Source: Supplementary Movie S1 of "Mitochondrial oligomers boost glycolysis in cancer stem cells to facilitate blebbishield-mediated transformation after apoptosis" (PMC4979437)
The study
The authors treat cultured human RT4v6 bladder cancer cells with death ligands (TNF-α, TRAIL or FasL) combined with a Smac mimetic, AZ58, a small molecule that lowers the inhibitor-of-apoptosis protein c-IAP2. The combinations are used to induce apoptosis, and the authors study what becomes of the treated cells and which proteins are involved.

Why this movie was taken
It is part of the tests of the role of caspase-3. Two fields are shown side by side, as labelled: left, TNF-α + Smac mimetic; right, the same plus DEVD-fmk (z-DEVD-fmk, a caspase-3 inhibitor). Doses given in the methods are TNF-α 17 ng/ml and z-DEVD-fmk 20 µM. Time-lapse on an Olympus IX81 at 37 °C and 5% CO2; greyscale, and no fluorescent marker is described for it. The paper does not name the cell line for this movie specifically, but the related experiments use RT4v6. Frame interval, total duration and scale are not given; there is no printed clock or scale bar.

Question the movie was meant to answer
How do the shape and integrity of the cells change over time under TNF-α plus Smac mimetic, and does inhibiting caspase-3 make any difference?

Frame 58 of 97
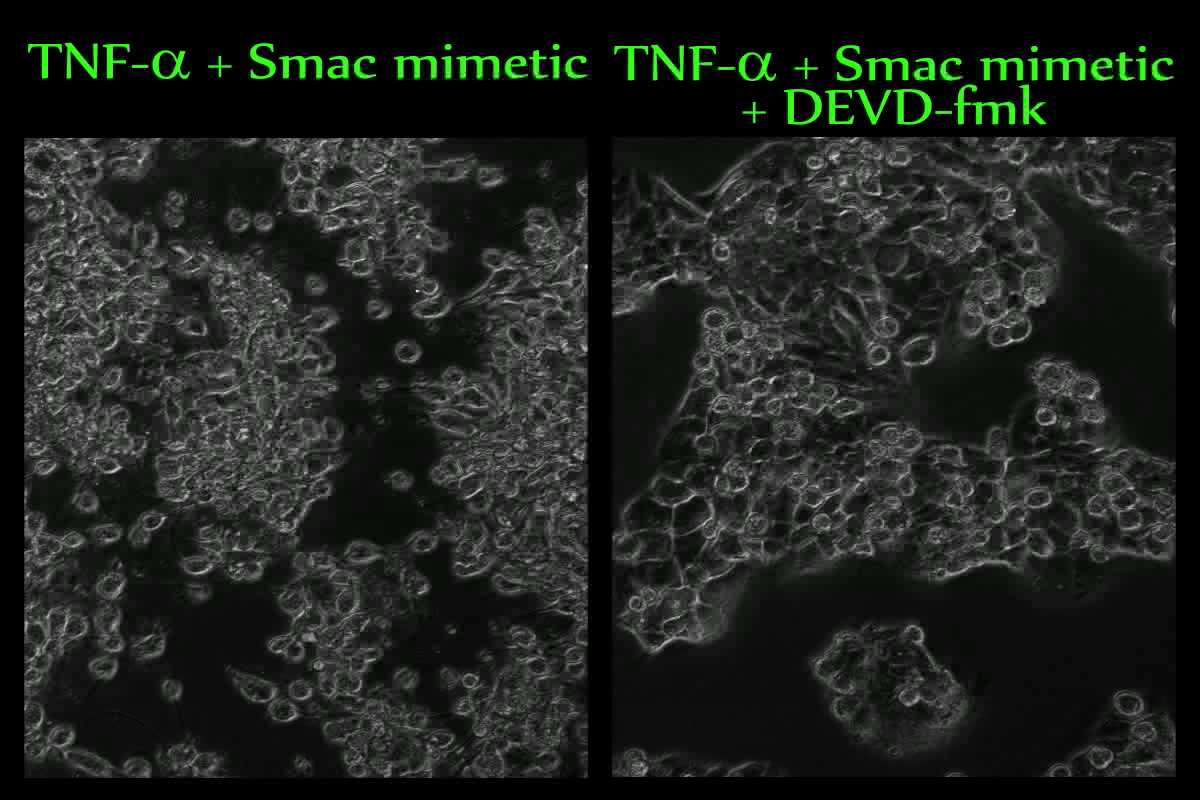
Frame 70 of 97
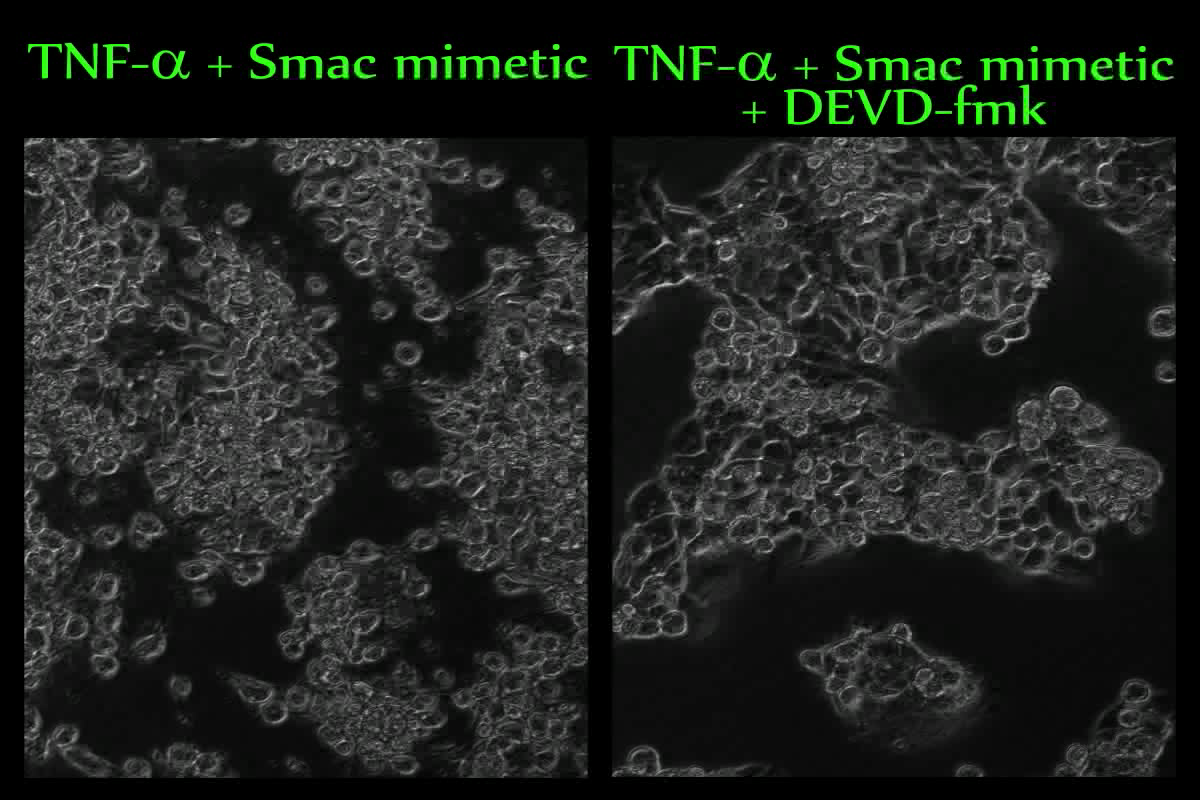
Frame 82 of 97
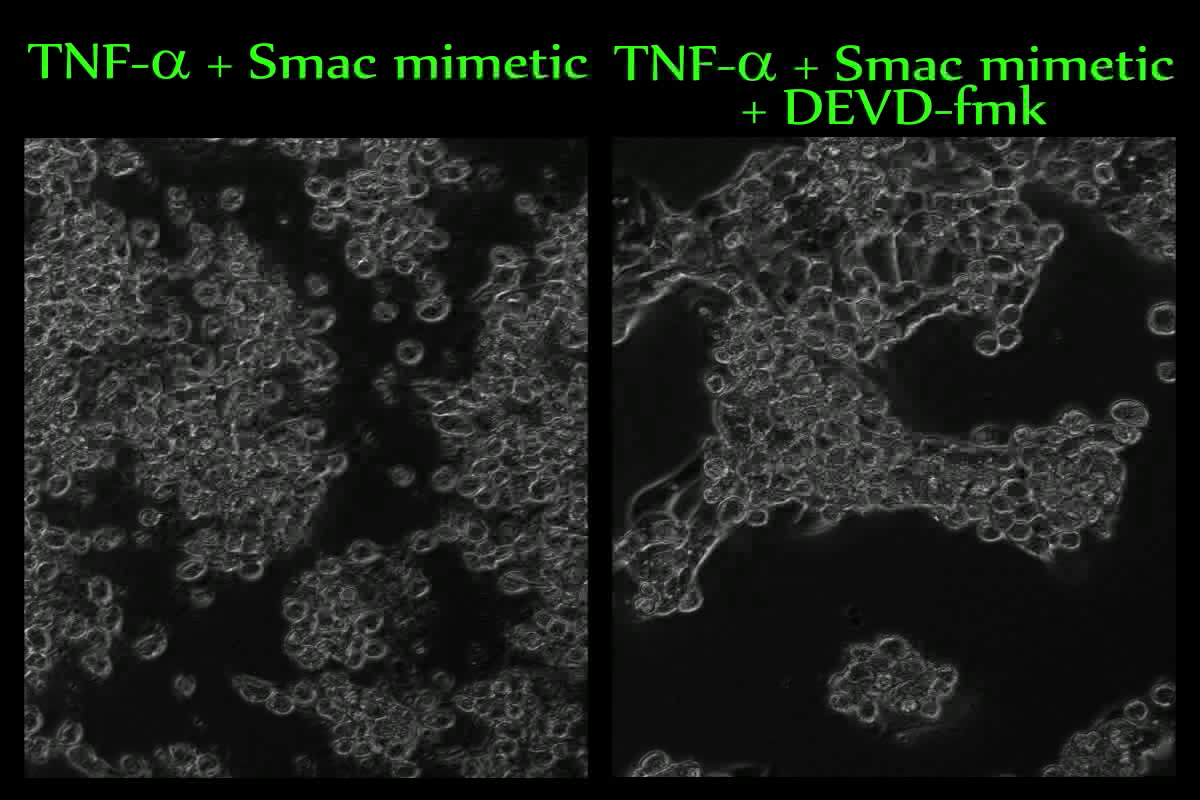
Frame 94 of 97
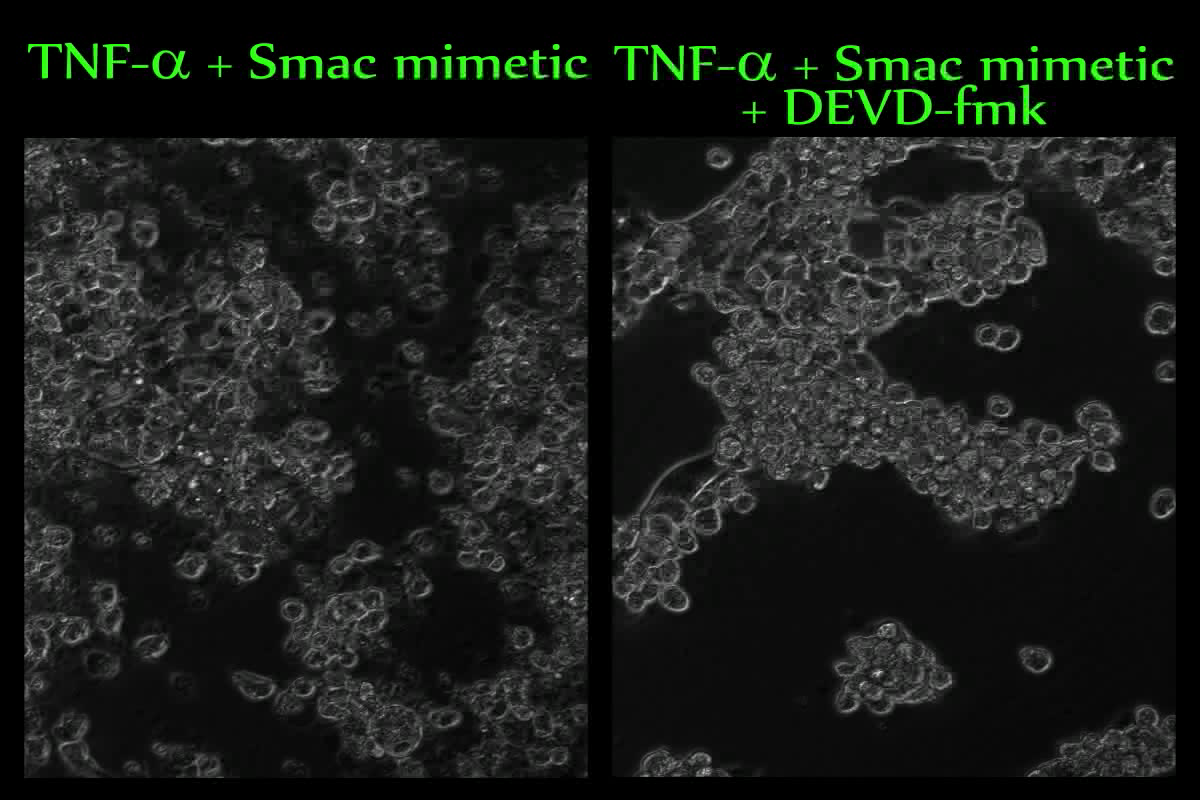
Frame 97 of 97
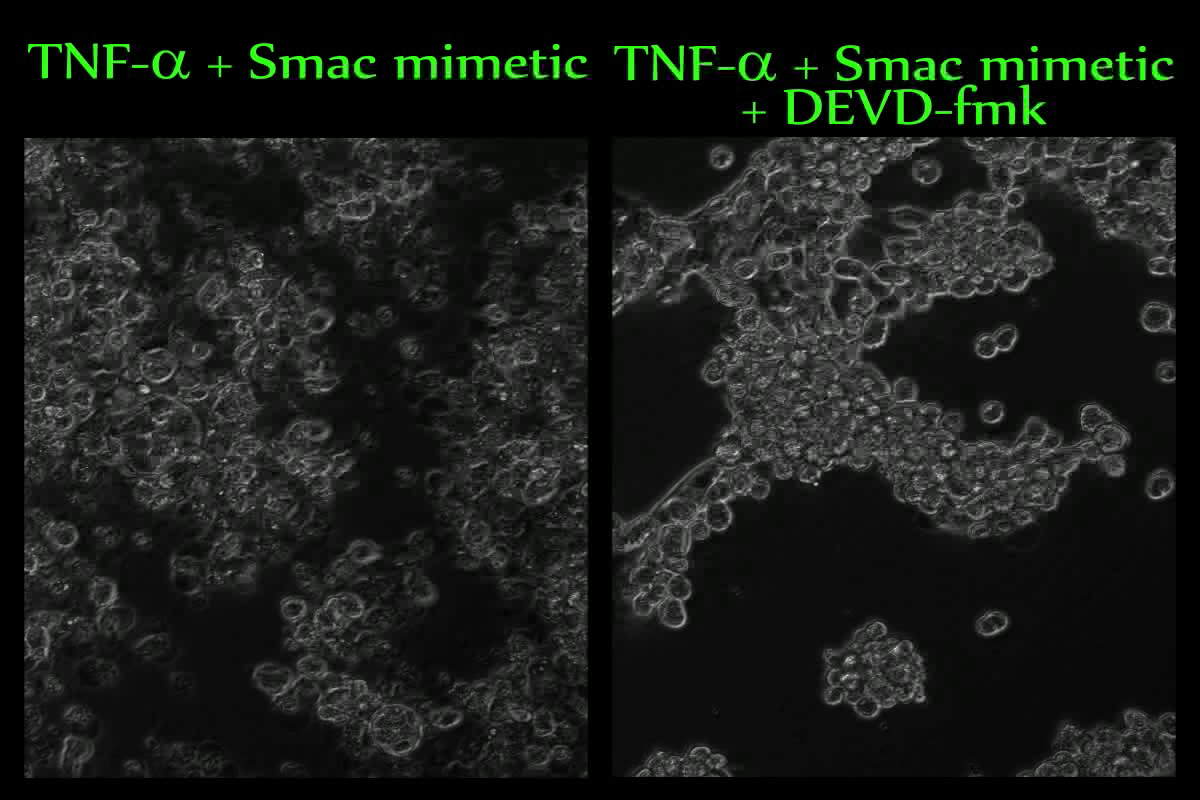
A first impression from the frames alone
A second, delayed death step: bright-rimmed bodies turn into pale, sometimes ballooned ghosts only without DEVD-fmk. Cells that executed by about frames 18-34 keep sharp, refractile outlines for some 50-60 frames. Most of them then lose their rims one by one, mainly from frame 91. By frame 97 pale granular bodies dominate, while the neighbouring inhibited cells stay bright-rimmed. Unengulfed apoptotic cells are known to end in secondary necrosis, through ATP loss or caspase-3-cleaved gasdermin. The long stable plateau before failure suggests these bodies maintain themselves for a while and then run out of a resource or lose a membrane barrier. That this step needs a DEVD-sensitive protease is inference, because the inhibited culture may simply be later.

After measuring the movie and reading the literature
Dying cells fade late, less with caspase-3 inhibitor
Cancer cells killed by TNF plus a Smac mimetic round up, keep bright outlines for dozens of frames, then fade or swell into ghosts one by one, and this is rare by the end of filming when a caspase-3 inhibitor is added; the paper already reports it, citing this movie, as secondary necrosis prevented by the inhibitor.

What could not be shown comes first. The movie cannot prove that the inhibitor slows the second death step itself. That needs each cell's time from rounding to fading in both fields, and cells move, overlap and run out of film. The substitute, aligning whole fields by age, splits: aligned at half of the rounding rise, the uninhibited field keeps 56-78% of its bright area against 91-97%; aligned at 90% of the rise, 80-93% against 91-97%. And 'only without DEVD-fmk' is wrong: at least one ballooned ghost appears in the inhibited field at frames 92-97.

When a cell dies by apoptosis in a dish, nothing is there to eat it. It shrinks to a bright, rounded body and later leaks, swells and fades. Without inhibitor that second step is plain. Bright-rim area peaks at frame 50, slips from about 60-70 and then falls fast, losing 66% by frame 97. All 15 occupied blocks of that field end below 65% of their peak. Of 11 hand-picked isolated bodies, 10 lost their rims, at frames from 84 to 97, and one stayed bright; four of these falls rest on the last frame or two. Some swelled into pale discs with a dark halo. Sharp and faded bodies lie side by side, so this is not defocus.

The inhibited field keeps 96% of its peak bright area to the end, and about 3 of 3 tip cells rounded by frames 40-44 are still bright, with some doubt over identity. But it also rounds later and far more slowly. I put 60% on a true slowing of the second step.

The second movie shows the same ghosts after cycloheximide plus TNF-alpha, and some after cycloheximide alone, but has no inhibitor arm.

The paper already has the finding. Its text cites this very movie for secondary necrosis prevented by z-DEVD-fmk while rounding is not. Figure 2d points arrows at the same bodies. Figure 1d plots the delay in bulk: the apoptotic PARP fragment peaks near 4 h and the necrotic one climbs later. Figure 5k gives about 93% secondary necrosis, and about 45% with DEVD, at 24 h, which fits reduction and not abolition.

Cause is untested here. The authors favour ATP shortage. Others show caspase-3-cleaved gasdermin E causing ballooning, with its loss only delaying leakage or making no difference. What remains new is per-cell timing, in frames of unknown length. I score it as ordinary and already in the source paper.

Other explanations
1. Inhibited field merely later or slower (about 35-40% as the whole difference in this movie): rounding half-rises 10-13 frames later and takes much longer (90% at frames 64-69 against 35-41), and a first ghost appears at f92. Against: about 3 of 3 early-rounded cells still bright, and half-rise alignment.
2. Focus, dimming or compression (about 2%): neighbours fail at different frames while others stay sharp.
3. Detachment and floating out of focus (about 5% as main cause): most fade in place and some swell.
4. Mechanism, ATP/glycolytic shut-down, the authors' view: lactate is low and rescued by DEVD (Fig. 5j; Fig. 7). Correlative; untested in the movie.
5. Mechanism, caspase-3-cleaved gasdermin E: fits ballooning but untested in these cells and not always needed.
6. Necroptosis: unlikely, since caspase inhibition would be expected to favour it (established knowledge); not tested here.

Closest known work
Nearest: PMC4979437 (source, opened): same event, movie, inhibitor effect and ATP explanation, with bulk timing in Fig. 1d. What is left is only per-cell timing in frames.
PMC5216131 (passages opened): caspase-3-cleaved DFNA5/GSDME drives ballooning after blebbing, with time-lapse; macrophages and 293T cells, not RT4v6.
PMC8720079 (passages opened): GSDME speeds permeabilisation after anti-Fas in L929 cells, and its loss delays but does not prevent it, with cells staying longer in a sublytic phase.
PMC12697764 (passages opened): secondary necrosis in HeLa cells can occur without GSDME.
PMC4876976 (passages opened): same group, blebbishield formation; the searched terms gave no passage on secondary necrosis.
PMC6288192 (not opened; openings): GSDME and onset of secondary necrosis in Jurkat and THP-1 cells.

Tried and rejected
Age-matching of the two fields: supports an inhibitor effect on the second step if aligned at half-rise, but hardly at all if aligned at 90% of the rise; my first draft reported only the favourable version. 'Absent with DEVD': rejected, at least one ghost seen. Focus or brightness change: rejected by sharp neighbours. Repeated or spliced frames: none. Laplacian/SD sharpness: stayed at 0.127-0.135 after f30 without inhibitor, so no sign of overall defocus, but uninformative about ghosts. Inhibited cells R1 and R2 drifted in late, so give no age. Block counts in the inhibited field (4 of 14 fall) are confounded by sheet retraction. Per-cell blebbing-to-failure intervals could not be obtained.

